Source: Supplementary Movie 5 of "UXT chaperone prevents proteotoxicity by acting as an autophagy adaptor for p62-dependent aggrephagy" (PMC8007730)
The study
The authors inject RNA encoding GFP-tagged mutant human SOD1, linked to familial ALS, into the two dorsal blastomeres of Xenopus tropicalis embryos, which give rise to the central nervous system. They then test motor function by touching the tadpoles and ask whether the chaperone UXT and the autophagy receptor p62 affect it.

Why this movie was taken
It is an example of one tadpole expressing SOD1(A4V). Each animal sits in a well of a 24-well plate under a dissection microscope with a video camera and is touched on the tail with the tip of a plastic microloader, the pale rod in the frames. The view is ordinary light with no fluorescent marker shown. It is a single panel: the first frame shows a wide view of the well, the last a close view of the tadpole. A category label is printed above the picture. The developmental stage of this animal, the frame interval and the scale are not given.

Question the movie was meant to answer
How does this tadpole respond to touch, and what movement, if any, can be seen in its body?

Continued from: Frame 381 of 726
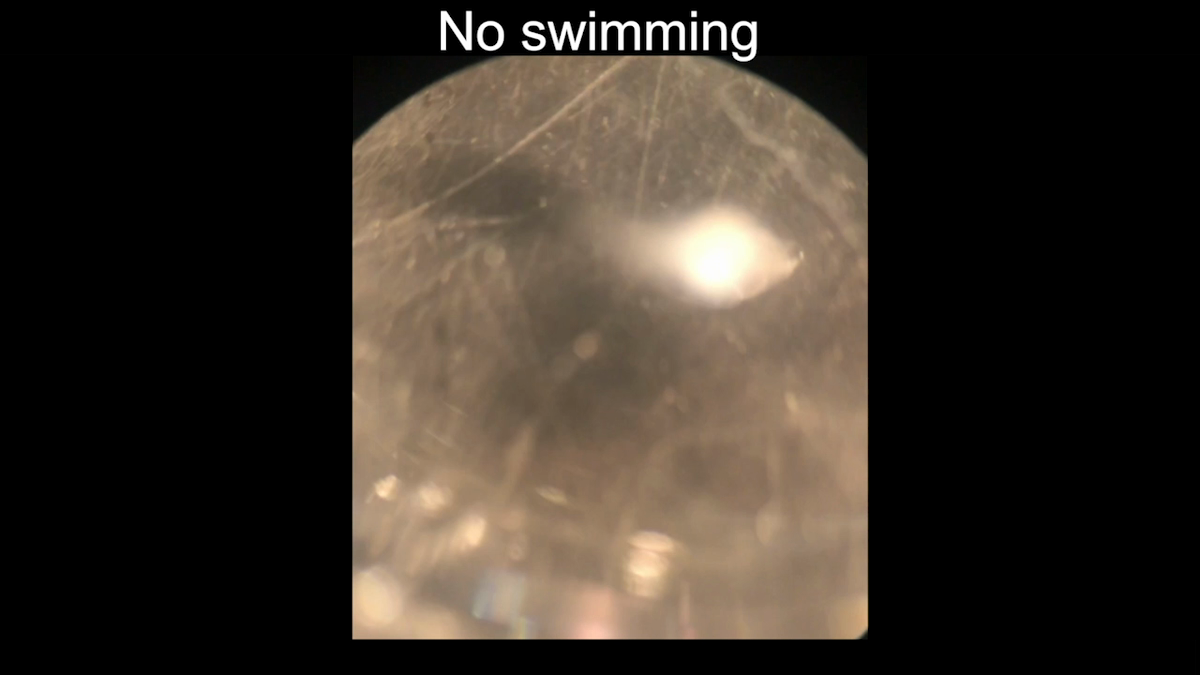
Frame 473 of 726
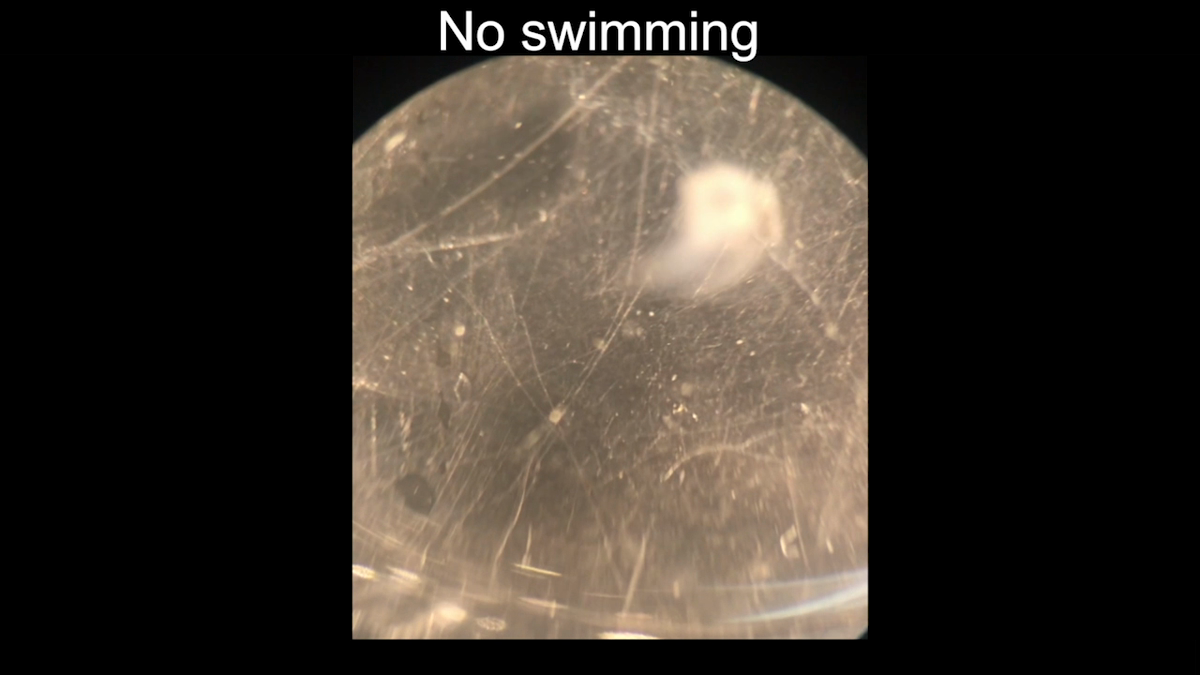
The tadpole keeps slowly reorienting with no rod in the well, and again without a tail beat that I can identify. Marks on the well floor keep their orientation while its body axis swings by about 40 degrees, in the same sense as its earlier turn and at a similar slow pace. The trunk then looks shorter and a thin transparent margin, probably fin or skin, shows beside it for a while, suggesting some roll or pitch that makes the last part of the turn hard to read.

Because the turn never clearly stopped, reversed or restarted, residual water swirl remains the simplest explanation. In other work, multiciliated epidermal cells of *Xenopus* embryos drive water along the skin, and cilia could help turn a free body without nerve or muscle. Settling is another possibility; beating cilia are not resolved.

Slow turning would therefore not show that motor neurons expressing SOD1(A4V) still work. A weak, sustained muscle contraction cannot be excluded while the animal is out of focus.

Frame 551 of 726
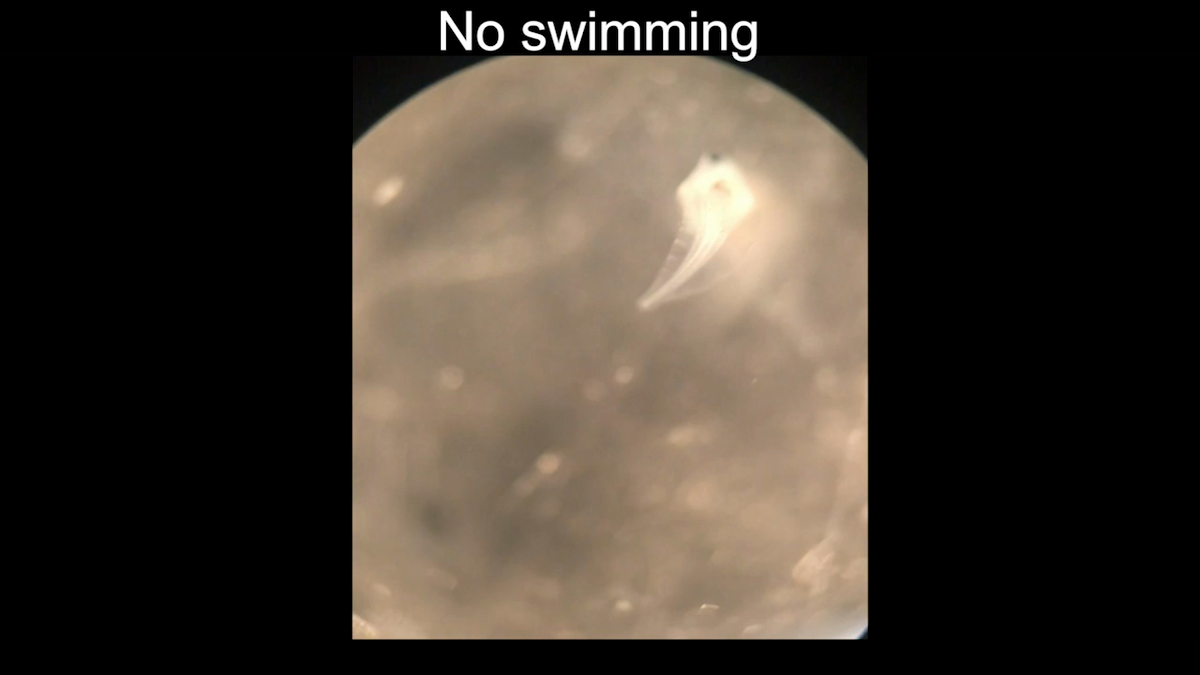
The tadpole is still making no coil or swimming beat that I can identify, and its body is now clear enough to suggest why its posture is curved. Transparent flaps border both sides of the tail and look like fin, with ladder-like ridges along the concave edge. If these are the dorsal and ventral fins, the tail bends in the plane of the fins, whereas swimming muscle bends it left-right. That favours an axial growth defect over a sustained one-sided contraction, although the ridges could be muscle segments and tilt could mislead.

The dark patch at the front tip, which I called an eye, could equally be the cement gland. Brown speckles on the body are probably pigment cells.

The head sharpens before the tail as focus leaves the floor, so the animal is probably tilted tail-up. Once it can be read again, its axis turns by only about another 15 degrees, in the same sense and more slowly than before. This smooth drift is not evidence of twitching. Residual motor output despite SOD1(A4V) remains untested.

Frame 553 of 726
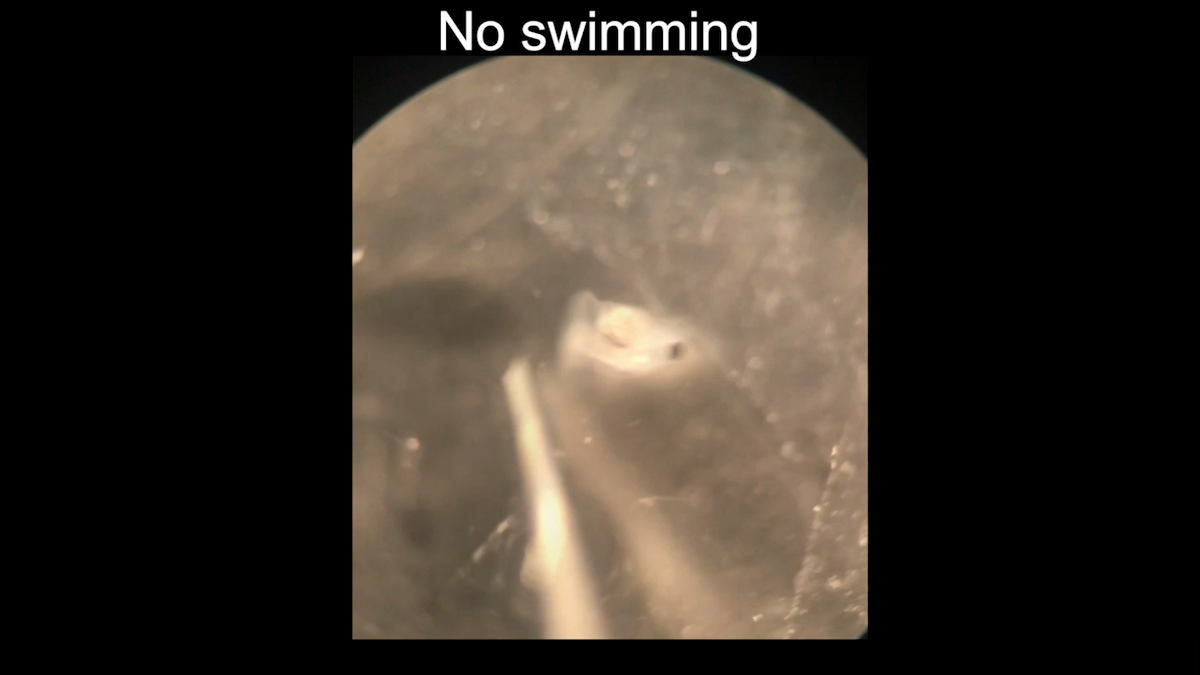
The tadpole's new position and heading cannot be read as an escape response: the well background changes and the rod appears in a single frame step, so this is almost certainly a cut in the recording, with an unknown gap. Whatever the nerves and muscles did in between is not shown.

What follows is probably the start of a new touch trial. The rod tip lies near the tail end, but a gap remains and no contact is visible, so the skin sensory neurons may not yet be excited. No coil or beat can be judged, because the tail is foreshortened or blurred, with only a transparent fin-like flap visible.

The dark spot now has pale tissue all around it, which favours an eye on the side of the head over the cement gland. A curved crease in the pale belly could be early gut folding. Neither tells us whether SOD1(A4V)-expressing motor neurons still work, but this closer view might reveal small twitches on touch.

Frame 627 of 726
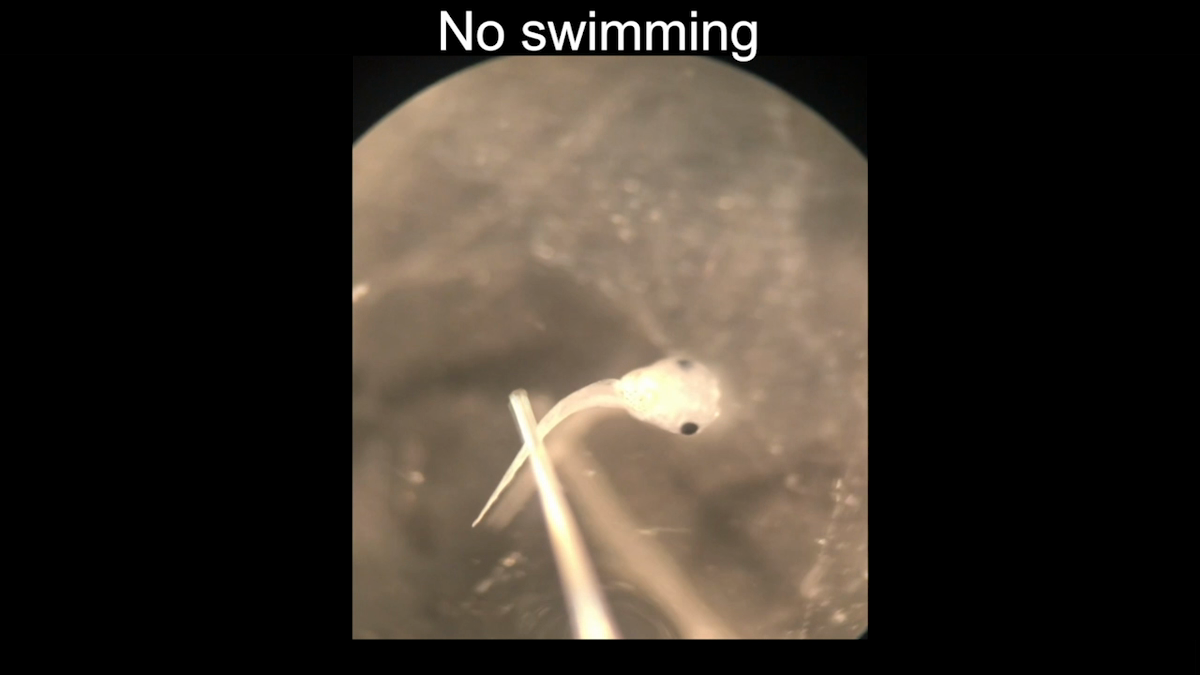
The tadpole rolls about its long axis but does not swim, though the rod now lies across its tail and probably touches it. It first lies on its side, one eye showing and fins spread flat. As the rod moves over the tail, it rolls in steps until both eyes show and the fins are nearly edge-on. The belly, which lay along one edge, has rolled toward us, so the animal probably ends belly-up, and it makes no visible attempt to right itself. One sudden shift moves rod, body and focus together, and the recording may skip there, so it cannot be read as a twitch. Passive rolling by the rod is the likelier cause, with no coil or alternating beats.

Paired, pigmented eyes settle the cement gland question. Normal *Xenopus* tadpoles already swim when touched before their eyes are this dark, so simple immaturity is an unlikely explanation.

The tail still curves with the fins edge-on, so it now bends left-right. My earlier idea of a fixed bend in the fin plane therefore looks doubtful: a flexible tail bent by the rod, or weak one-sided muscle contraction, fits better. SOD1(A4V) may be disrupting motor output, but touch sensation remains untested.

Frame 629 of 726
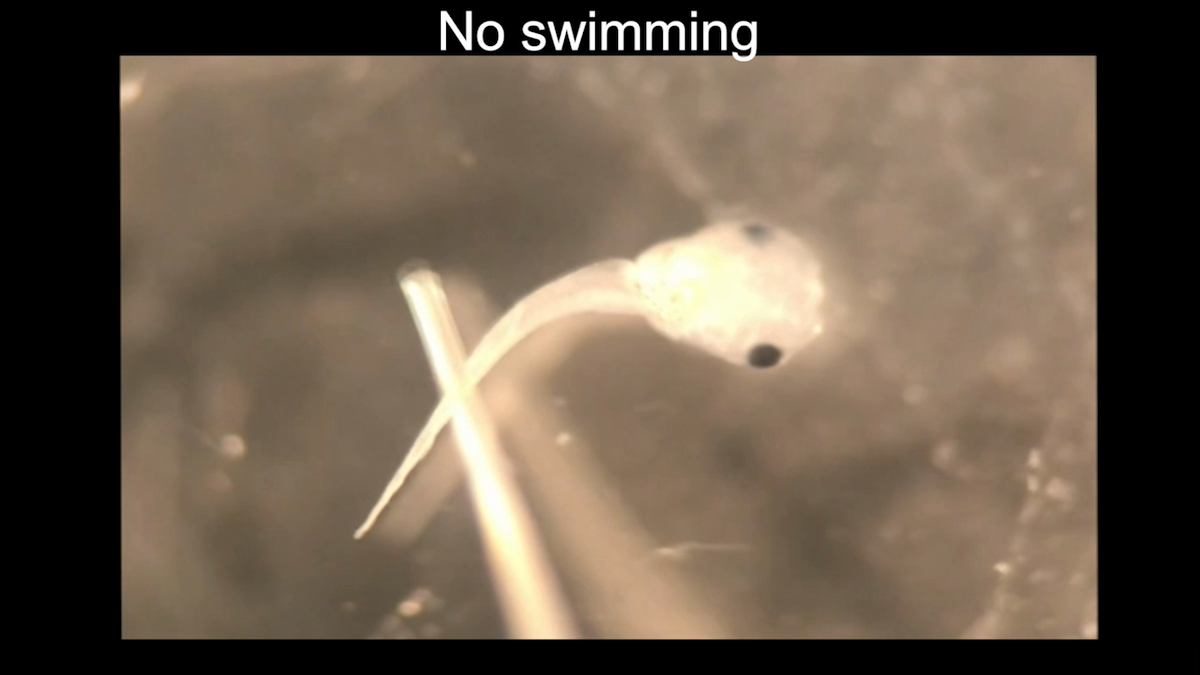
The tadpole does not visibly respond here: the head, trunk and curved tail keep the same pose against the rod, and the sudden enlargement is a change of framing in the edit. With only a couple of frames, this steadiness says little about reflex failure, because a coil could start later.

The larger view does help with the tail's posture. The tail and rod both cast shadows or reflections clearly offset from themselves, so the tail is probably held above the well floor where it crosses the rod. Mechanical support could therefore keep it bent without any muscle contraction, although a weak one-sided contraction is not excluded. One eye is sharp and dark while the other is fainter, so the animal is probably still rolled slightly to one side.

The magnification may now be enough to show small twitches. Any tail movement while the rod stays still would be better evidence that motor neurons expressing SOD1(A4V) still activate some muscle.

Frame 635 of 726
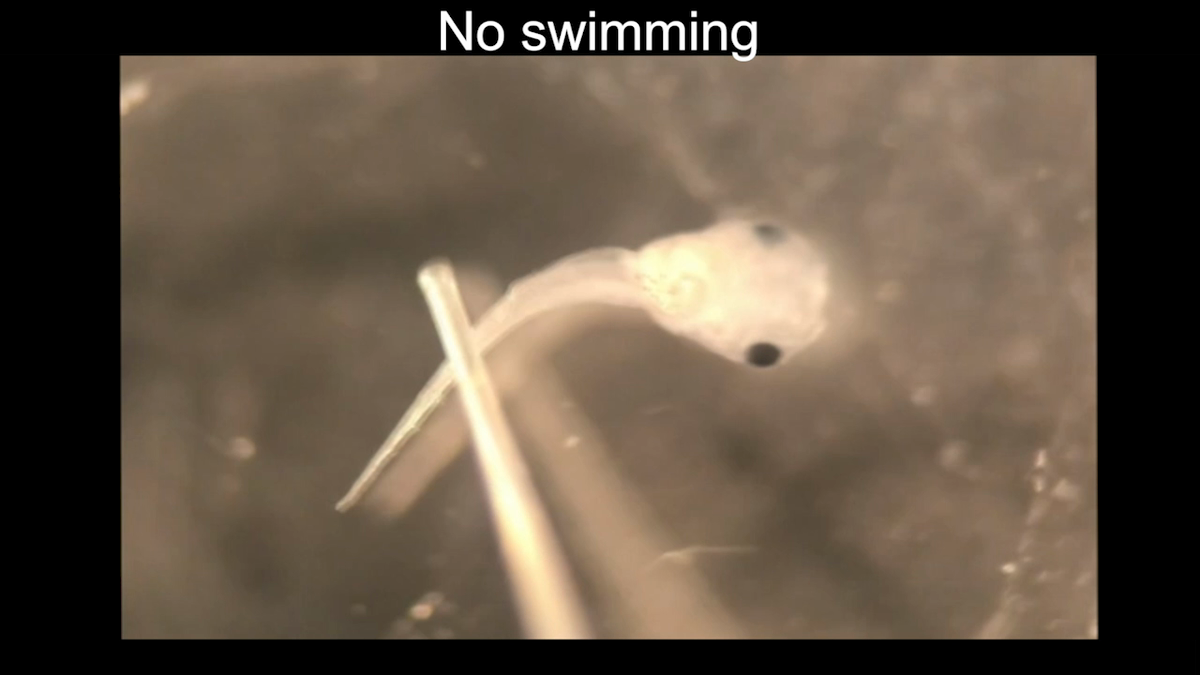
The tadpole's tail partly unbends and twists while the head and trunk stay almost in place, so the movement is mostly confined to the tail and moves it nowhere. The tip shifts outward, away from the concave side, and the bend beyond the rod opens slightly. A fin-like margin appears along the convex edge, and the distal tail shows a broader face by the end, as a slight roll would produce.

The tip starts moving while the rod is nearly, but not completely, still, and its shift is larger than the rod's. A weak contraction of some tail muscle segments is therefore possible, perhaps driven by surviving motor neurons despite SOD1(A4V). The rod then slides slightly toward the trunk, so elastic recoil or twisting of a flexible tail under contact explains the same motion.

No coil or left-right alternation follows. Repeated tail jerks with the rod still would favour twitching, and the small unbending suggests that at least part of the bend is not rigid.

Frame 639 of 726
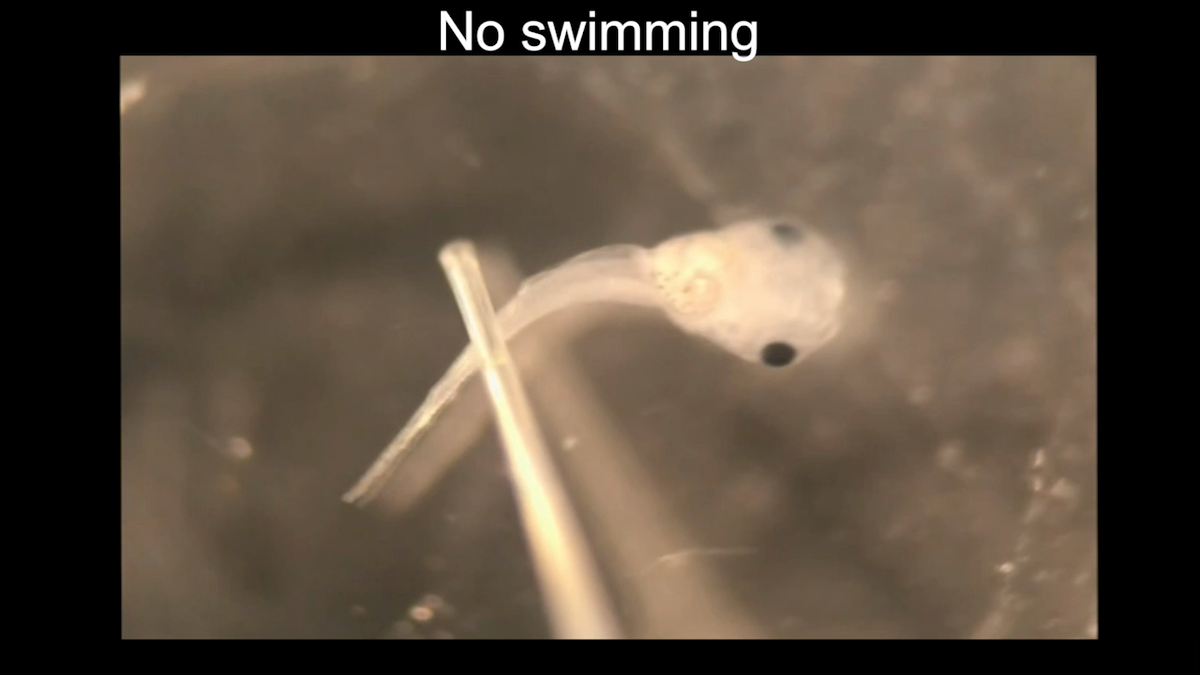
The tadpole is pushed a short way head-first by the rod, with no swimming of its own that I can identify. The rod and distal tail move first, while the head barely shifts; then the head and trunk follow by about half an eye's width, in the rod's direction, while the well floor stays still. That order fits force passing from the touched tail into the trunk, and makes tail contact much more likely than in my earlier notes. Skin mechanosensory neurons have therefore probably been stimulated, yet no coil or alternating bend follows in this short interval.

The tail tip goes slightly toward the concave side, then along with the body, and ends showing a broader face, as twisting under the rod would produce. A small contraction could add to this, but rod movement obscures it. Whether SOD1(A4V) blocks sensory drive or motor output remains open.

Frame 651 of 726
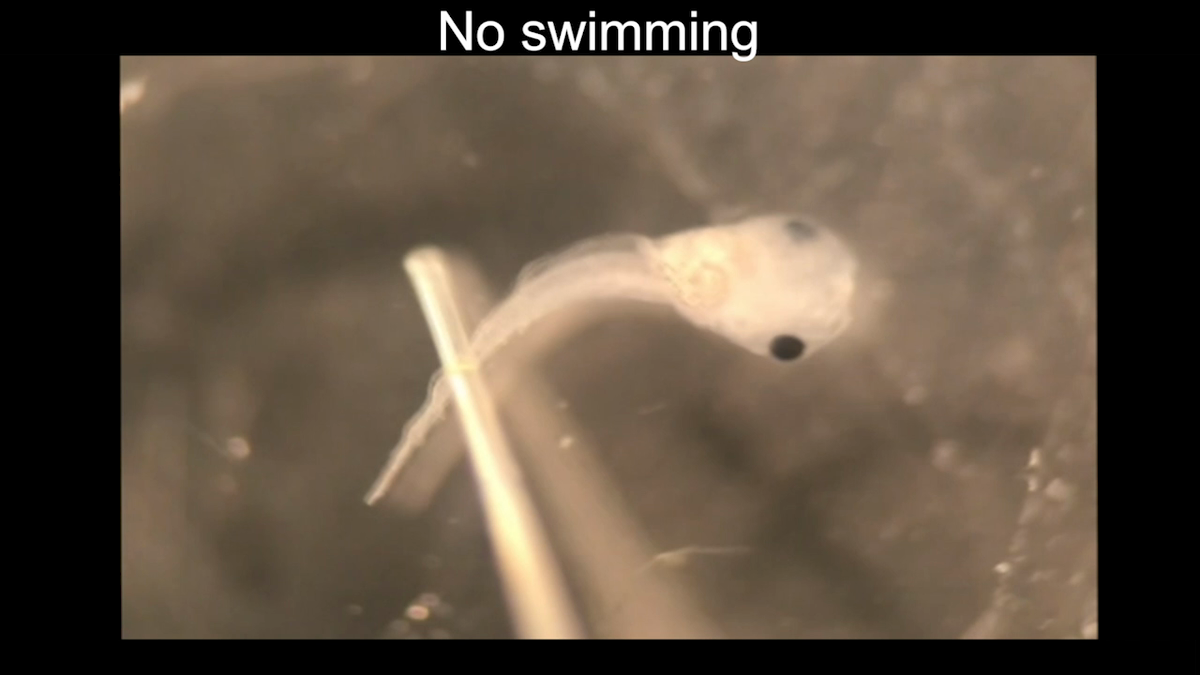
The tadpole's tail bends and twists slightly across the rod, but this still does not become a coil or swimming. Early in the interval, the distal tail swings roughly 5-10 degrees toward the concave side and looks narrower, while the head moves forward by only a fraction of an eye's width. The new pose then largely holds. Weak one-sided contraction could contribute, but the rod also shifts slightly, so twisting and recoil of a flexible tail remain likelier. A twitch would more convincingly be followed by relaxation or repetition.

A faint pinkish patch shows between the gut and the eyes, where the heart lies on the belly side, and its brightness flickers weakly. A blood-filled, beating heart is possible, but the interval is too short to show a rhythm.

The transparent margin along the distal tail now looks ruffled, probably because the thin fin is folding or crumpling. The ridges I tentatively called muscle segments earlier could therefore be fin folds.

At the end the rod slides toward the tail tip, probably stroking the skin, yet the head and trunk stay put. Either the touch signal is not reaching the motor circuit, or SOD1(A4V)-impaired motor output is too weak to move the body.

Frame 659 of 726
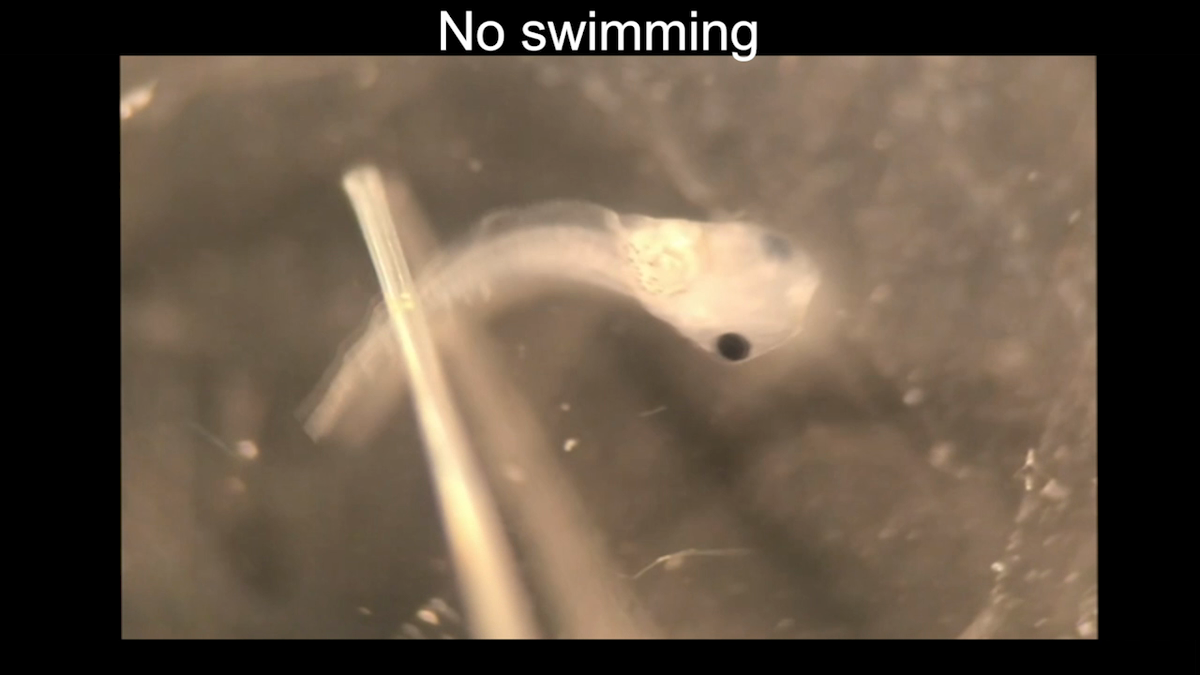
The tadpole is dragged backward by its touched tail, and I can identify no swimming of its own. The rod shifts first while the head barely moves. The body then follows tail-first, carrying the near eye back by more than its own width over an unchanged floor. Backward travel in step with the rod points to towing, since escape swimming would drive the head forward. The head also yaws roughly 15 degrees toward the concave side. A weak one-sided contraction could add to this, but the pull on the tail explains much of it.

The distal tail loses its narrow, ruffled look and shows a broader, blurred face. The pose I noted as holding has therefore reversed, but the rod's movement makes passive untwisting likelier than muscle relaxation. Ridges reappear along the concave edge near the rod, which supports fin folds over muscle segments.

Even sustained pulling, probably a stronger stimulus than brief touch, evokes no alternating beat. Weak motor output linked to SOD1(A4V) fits, but sensory failure does too.

